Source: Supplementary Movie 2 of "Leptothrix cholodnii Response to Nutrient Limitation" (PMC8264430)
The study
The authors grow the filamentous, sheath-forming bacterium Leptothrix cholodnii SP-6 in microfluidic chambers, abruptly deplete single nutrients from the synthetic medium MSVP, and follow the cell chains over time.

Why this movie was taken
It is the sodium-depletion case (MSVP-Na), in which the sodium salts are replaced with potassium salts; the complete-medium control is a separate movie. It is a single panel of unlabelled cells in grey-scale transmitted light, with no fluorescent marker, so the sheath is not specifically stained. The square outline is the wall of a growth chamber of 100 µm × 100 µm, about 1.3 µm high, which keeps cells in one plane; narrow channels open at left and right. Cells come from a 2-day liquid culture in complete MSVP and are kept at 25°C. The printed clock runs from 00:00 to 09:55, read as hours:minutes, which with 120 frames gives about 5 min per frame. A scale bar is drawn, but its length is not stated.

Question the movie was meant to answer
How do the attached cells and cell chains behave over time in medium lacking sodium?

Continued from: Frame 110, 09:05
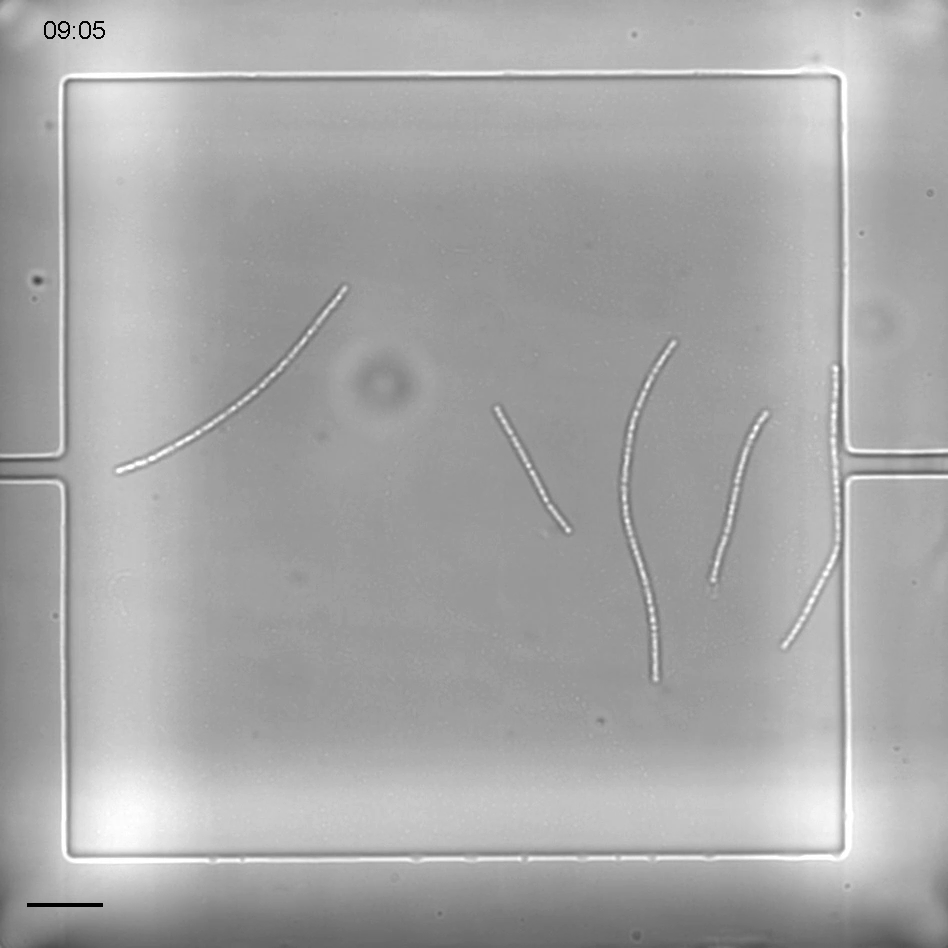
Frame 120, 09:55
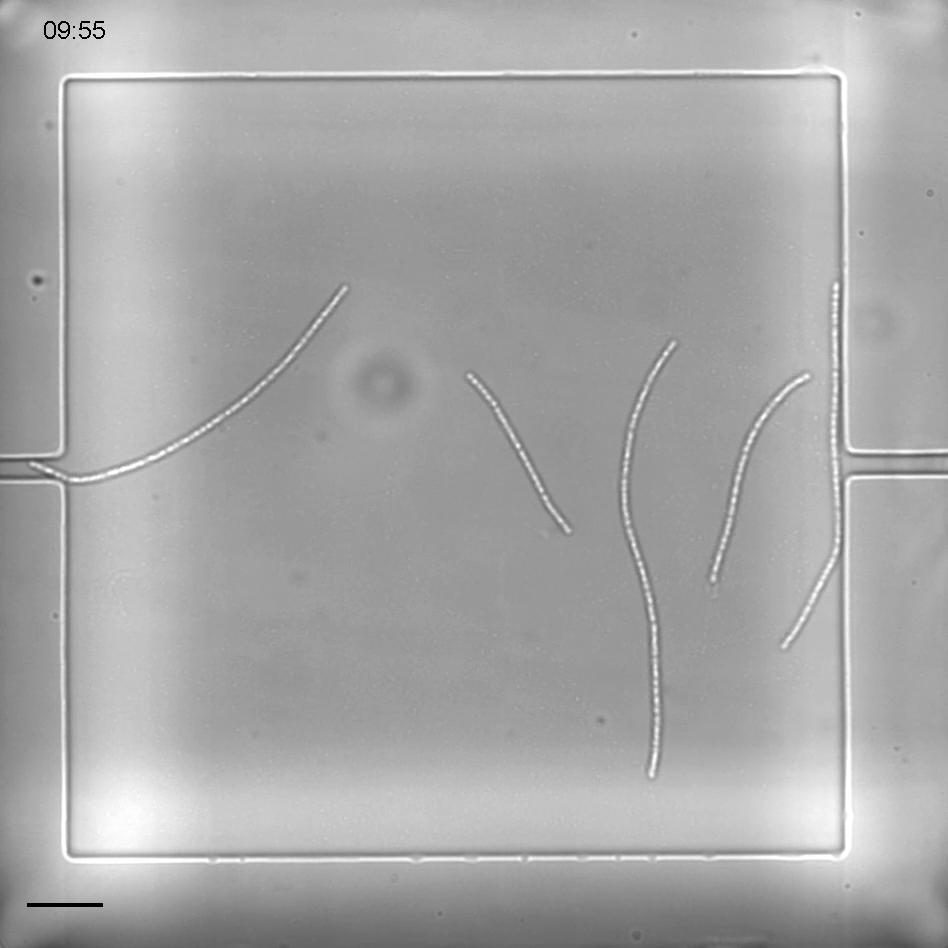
All five chains keep growing without external sodium right to the end. In 50 minutes each lengthens by roughly 27–31%, doubling in about 2.1–2.4 hours: the far and curved chains add about 12 µm, the wall-side chain around 11 µm, the short one 7 µm and the central one 5.5 µm. The lag differences have gone and no slowdown appears, so the requirement is probably low or met by trace sodium; any modest effect needs the complete-medium control.

The far chain's tip reaches the lip of the channel mouth at 09:35, is deflected around it by 09:40 and enters by some 4 µm. Like the wall-side chain, it is steered by the contact it meets rather than stalled.

Older curves in the central, curved and short chains stay put while their tips advance, which strengthens the idea that secreted fibrils or sheath hold the path. The short chain's end no longer slips, and its vacated remnant stays where it was, so that material is fixed to the surface independently of the cells. No chain visibly breaks or detaches.

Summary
*Leptothrix cholodnii* grows as chains of rods that stay joined end to end, so each chain lengthens by growth of its cells. Without external sodium, the five short rods or chains mostly grew slowly at first. The shortest pivoted and slid mainly within the first half hour, then held and led the growth. Growth rose at different times: the leaders were speeding up by 03:25, and all five were clearly growing by 05:00. By 09:05 their relative rates had converged, with doubling in about 2–2.5 hours, which fits staggered recovery from the older culture. From 00:00 to 09:55 they grew from roughly 3.5–9 µm to 24–57 µm, about six- to fourteen-fold.

Each chain advanced mainly at one end, probably through uneven adhesion by secreted fibrils. Four kept the other end nearly fixed. The short chain's anchored end slipped about 1.5 µm forward between about 06:45 and 08:40, leaving a faint remnant. The wall-side chain met the wall by 06:25 and slid along it; the far chain entered a channel at about 09:40. No chain visibly broke.

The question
This movie answers the question partly. In medium lacking sodium, the cells remain attached, chained and growing for ten hours, with no late slowdown; frames 00:00, 04:15, 06:30 and 09:55 show this. The late doubling time, while length rises six- to fourteen-fold, makes internal carry-over an unlikely sodium supply, so the requirement is probably low. Trace sodium, or relief by the extra potassium, cannot be excluded. In the separate complete-medium movie, one end again leads, and the better-attached chain later doubles in about 2.3 hours, so late growth here looks normal. Both chains there already doubled every 2–3.5 hours between hours one and three; here the five took about three to six hours to reach that. Lack of sodium may therefore lengthen the lag, but two control chains from one chamber cannot separate this from differences in the starting cells. Unstained images cannot show septa, adhesive fibrils or sheath composition, so a hidden effect on the sheath is possible.

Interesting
1. Older bends stay put while tips advance (06:30 against 09:55). Beads travel through these curves, faster the nearer they lie to the tip, so cells all along the chain grow and slide along a fixed path, perhaps inside a sheath or fibril track stuck to the surface. The stable path and sliding are clear; the cause is uncertain. Stain the sheath with a lectin and compare a sheathless mutant.

2. One end stays nearly anchored for hours while the other advances, and the two control chains show the same asymmetry. Older poles may carry more fibrils, or the first contact may simply persist. I am confident of the asymmetry, not its cause. Track pole age and image fibrils during attachment.

3. The short chain's anchored end slides forward with its end bead intact, leaving a straight-sided remnant that stays in place. The cells probably crept out of their own sheath rather than lysing; what moved them, such as drag on the growing part, is unknown. The slide is clear, but it is one event and the remnant is unidentified. Use a membrane-integrity dye with a sheath stain, and count such slips with and without sodium.

